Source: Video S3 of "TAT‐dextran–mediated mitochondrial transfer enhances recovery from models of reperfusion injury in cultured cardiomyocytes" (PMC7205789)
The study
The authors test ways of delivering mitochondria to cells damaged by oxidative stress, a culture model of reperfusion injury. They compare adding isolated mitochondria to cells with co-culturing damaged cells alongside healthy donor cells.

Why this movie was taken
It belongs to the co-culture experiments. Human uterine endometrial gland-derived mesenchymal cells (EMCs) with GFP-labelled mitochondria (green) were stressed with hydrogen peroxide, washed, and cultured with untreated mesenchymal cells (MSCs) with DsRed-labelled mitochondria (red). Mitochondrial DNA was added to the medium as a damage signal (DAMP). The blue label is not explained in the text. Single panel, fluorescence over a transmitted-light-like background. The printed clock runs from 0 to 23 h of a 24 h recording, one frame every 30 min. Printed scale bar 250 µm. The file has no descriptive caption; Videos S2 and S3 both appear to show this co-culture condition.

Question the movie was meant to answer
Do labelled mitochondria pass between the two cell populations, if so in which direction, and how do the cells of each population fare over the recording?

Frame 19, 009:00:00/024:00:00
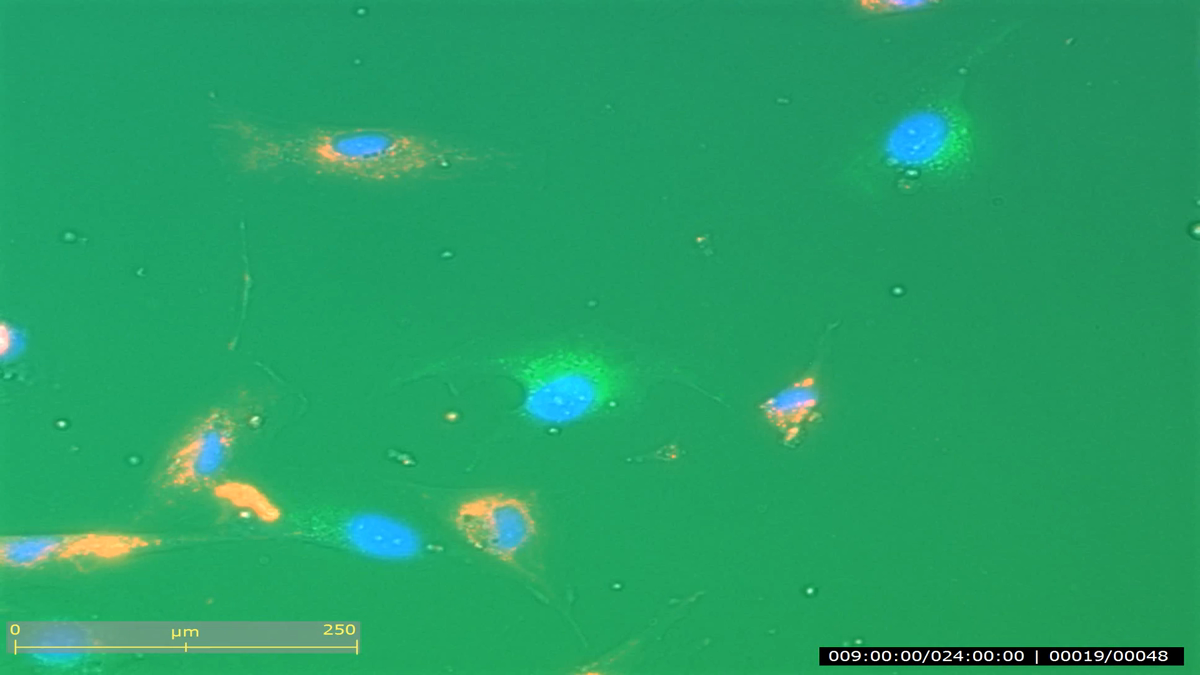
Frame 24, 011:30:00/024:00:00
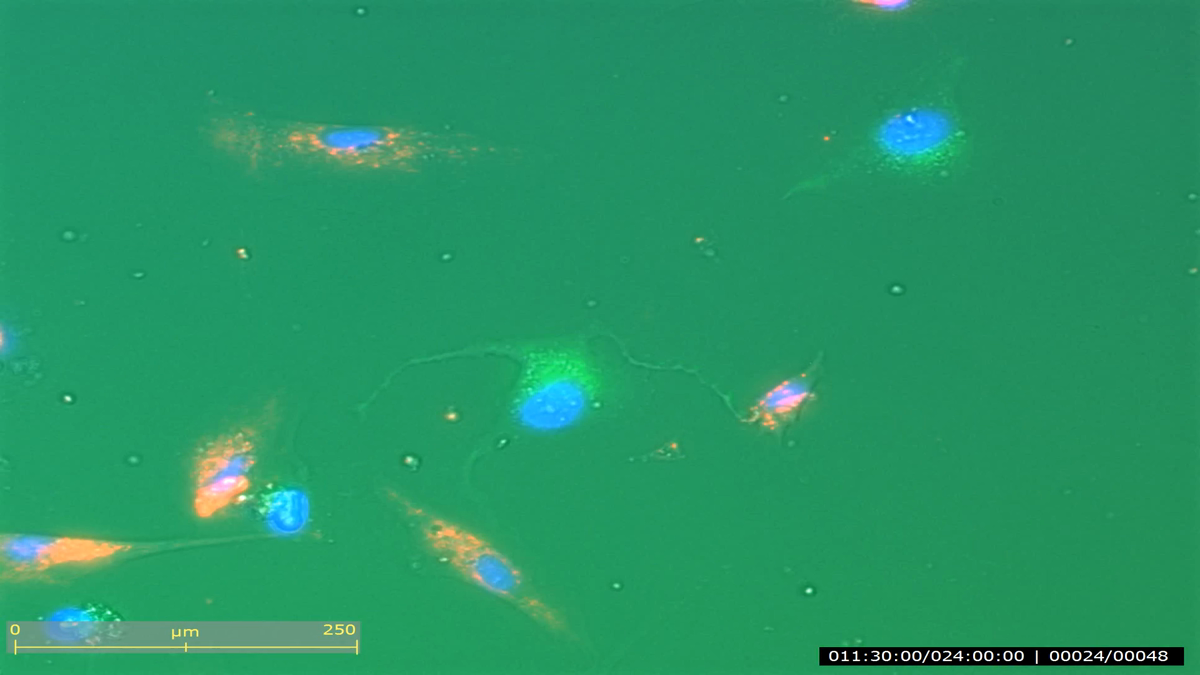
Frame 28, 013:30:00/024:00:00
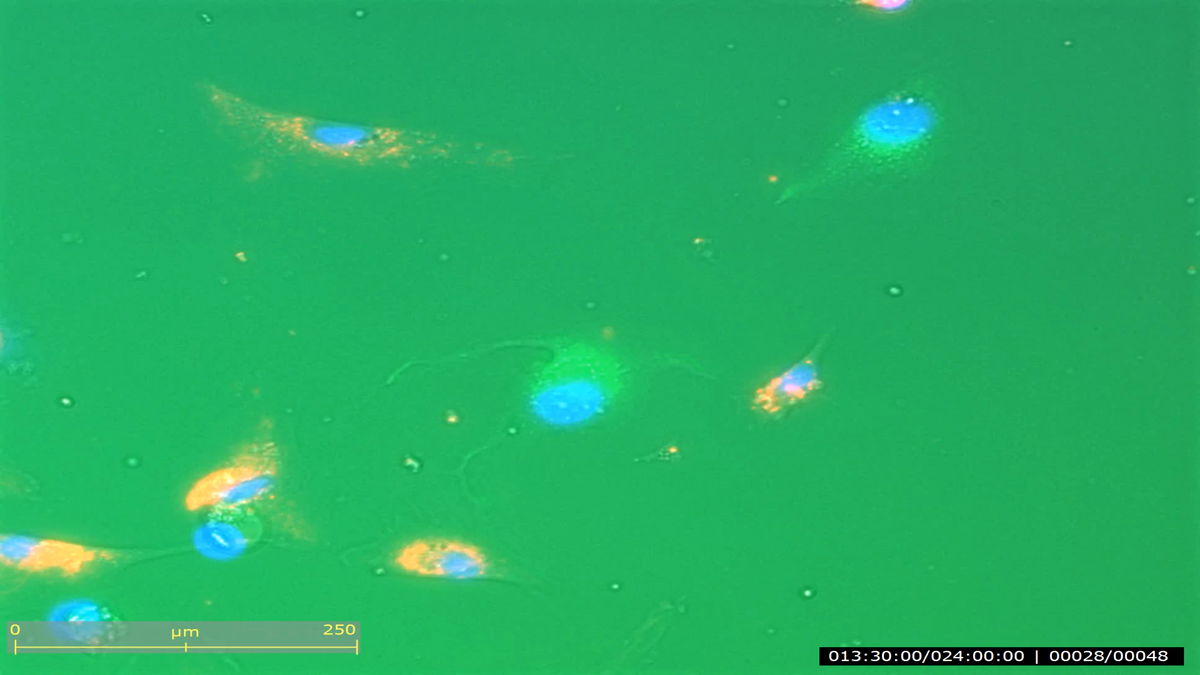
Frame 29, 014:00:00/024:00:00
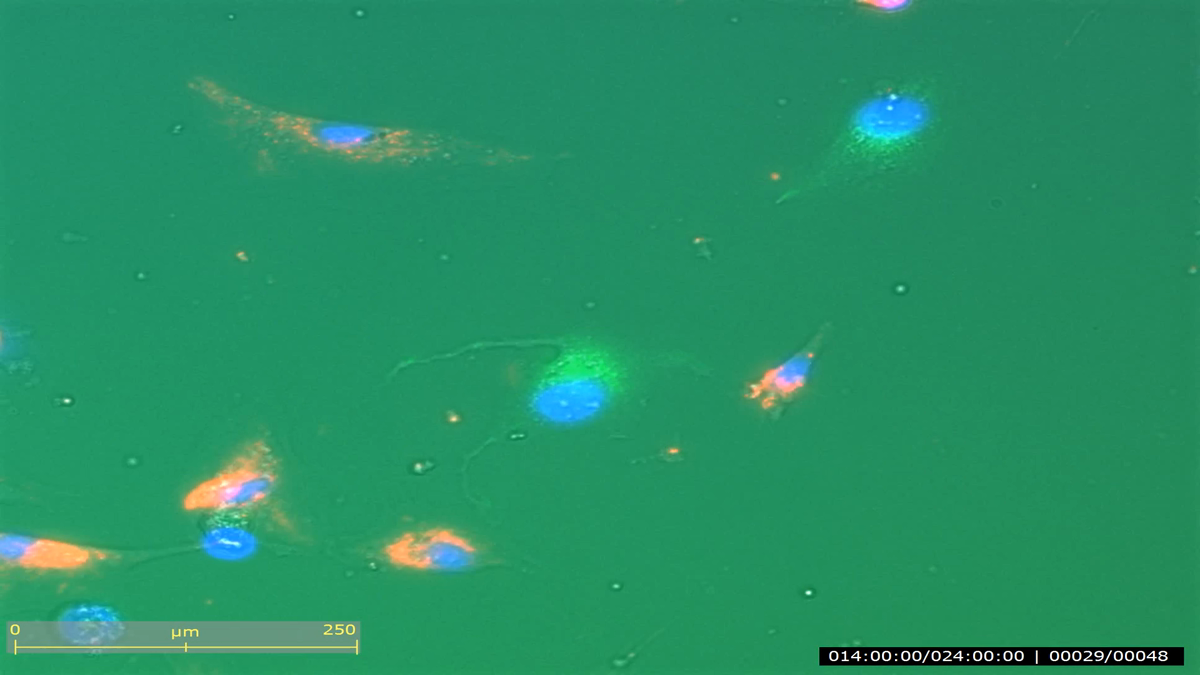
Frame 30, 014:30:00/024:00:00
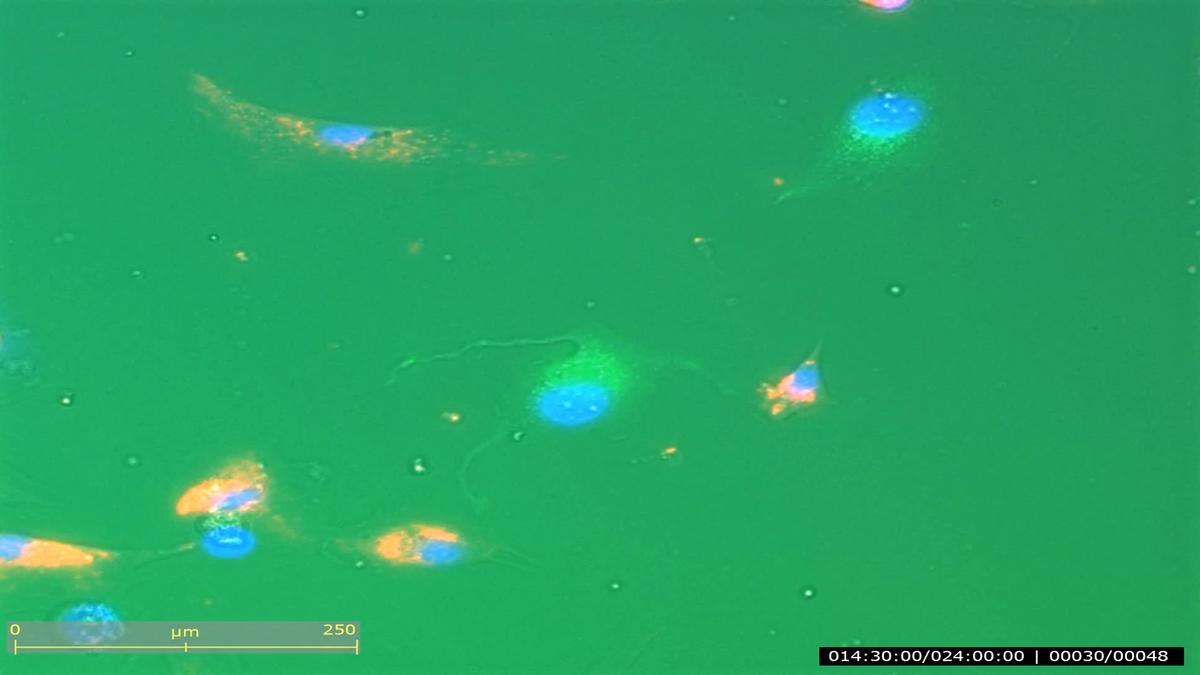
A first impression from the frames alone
A swollen pale bleb appears about 4 h after collapse in two EMCs, suggesting a corpse timer; the upper corpse may simply be younger. Seen: the weak EMC collapsed at 9:00-9:30 and shows a pale swollen bleb at 13:30, gone by 14:00. The central EMC collapsed at 16:00-16:30 and has a swollen bleb by 20:00-20:30, with GFP fading strongly by 21:30. The upper EMC collapsed at 18:30-19:00, so it is only about 4 h old at 23:00 and still keeps its GFP. Inference: time of collapse varies by many hours, but the step from collapse to membrane failure may be nearly fixed. This weakens my summary's claim that corpses decay in different ways, at least for central versus upper.

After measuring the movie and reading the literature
Dead cells burst after variable, not fixed, delays
In this movie three collapsed cells each swell a pale bubble about 3.5 to 4 hours after collapsing, but eleven similar corpses in two sister movies took 4 to 12.5 hours, so there is no shared fixed corpse timer.

The cells are endometrial mesenchymal cells (EMCs) stressed with peroxide. The first reader saw two collapse and, about 4 h later, push out a pale bleb, and proposed that the step from collapse to membrane failure is nearly fixed. The decisive test of membrane failure, an impermeant dye, cannot be run on these files; the timing test can.

What was seen is real. In Video S3 the weak cell collapses at 9:30 and has a bleb at 13:30. The central cell collapses at 16:30, balloons at 20:00, and its GFP falls about seven-fold by 23:00. The upper cell collapses at 19:00 and keeps its GFP, which argues against bleaching. A fourth corpse, at bottom left, collapses at 10:30 and swells at 14:00. So 3 of 4 corpses failed after 3.5-4.0 h and one was pending at 4.0-4.5 h. Taken alone, S3 favours the reader.

The reader named the refuting result: scattered delays in more cells. The sister movies supply it. In Video S2, described as the same co-culture with DAMPs, six EMC corpses pass through the same steps after 5.5, 5.5, 7.0, 8.0, 9.5 and 12.5 h. In S1 five take 4.0, 4.0, 4.5, 5.5 and 7.0 h. Thus 8 of 14 timed corpses took 5.5 h or more. In 9 of 14 the failure frame shows as a drop in image correlation, and those nine alone span the same range. No single delay fits within S2 or within S1, so a field-specific timer is not general either. What remains is that S3 is fast and S2 slow (p = 0.027), cause unknown.

The likely explanation is ordinary: cells that have collapsed lose membrane integrity late. Published time-lapse shows blebbing followed by ballooning (PMC5216131), and the sublytic interval lengthens without GSDME (PMC8720079); swelling and NINJ1 act in peroxide necrosis (PMC10657445). The pathway here is untested. The source paper calls the bursts necroptosis-like and shows before/after stills; Figure 3 gives the protocol and uptake only. I found no timing of this step in what I read.

A possible minimum lag of about 3 h (0 of 14 earlier) is only weakly supported within single movies, and the apparent link between late collapse and fast failure vanished there. The caution that the upper corpse may simply be younger stands; the timer does not.

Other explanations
1. Near-fixed ~4 h timer. For: 3 of 3 completed S3 delays, 6 of 14 overall within 3.5-4.5 h. Against: 8 of 14 took 5.5-12.5 h. About 4%. 2. A delay fixed within a field but different between fields. For: S3 brackets overlap; movies differ (Kruskal p = 0.011). Against: brackets share no value within S2 or S1. As a general rule about 5%; a shift of the average between fields (scale, dose, state, DAMPs) is possible, about 35%, untested. 3. Common shock at 13:30-14:00. For: weak and bottom-left fail 0.5 h apart. Against: central and upper do not respond then. About 5%. 4. Bleaching, focus or display artefact. Against: upper GFP persists while central GFP falls about seven-fold; changes are local to one corpse at a time. For: display flicker and compression exist. Under 3%. 5. Necroptosis, as the authors suggest. Shape alone cannot test it; the hours-long refractile stage fits apoptosis with secondary necrosis somewhat better. About 25%.

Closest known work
Nearest: PMC5216131 (opened, passages): time-lapse of etoposide-treated macrophages, blebbing then swelling and ballooning (secondary necrosis), DFNA5/GSDME-dependent. Same sequence; different cells and trigger; no delay distribution in the passages read. PMC8720079 (opened, passages): cells lacking GSDME stay longer in the sublytic phase, so the interval is adjustable; L929 cells. PMC8289853 (opened, passages): permeability dyes whose uptake order depends on GSDME. PMC10657445 (opened, passages): cell swelling and NINJ1 in H2O2-induced and secondary necrosis; same trigger, MEFs, population readouts. PMC6288192: title and opening only. Left as new: only 14 per-corpse delays in these EMCs, a descriptive detail.

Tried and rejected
Automated nuclear tracking lost the weak and bottom-left cells after collapse ('weak' values from frame 30 belong to an MSC and are discarded). Correlation dips did not give clear timing for S2 A as sharply as the rest (0.72 to 0.39) and failed for S1 c (noisy, moving); S2 D, S3 weak and S3 bottom-left were not measured this way and are timed by eye. Dips also occur just after collapse, so they support, not define, the viewed frames. The S1 EMC that retracts at frame 29 and turns lucent near 38, a corpse already dying at S2 frame 1, and MSC bursts were not scored. Later-collapse-fails-sooner trend: rejected. Tests were chosen after seeing the data; one viewer, not blinded. S1 may lack DAMPs, and S1/S2 are at another magnification (125 vs 250 um bar).

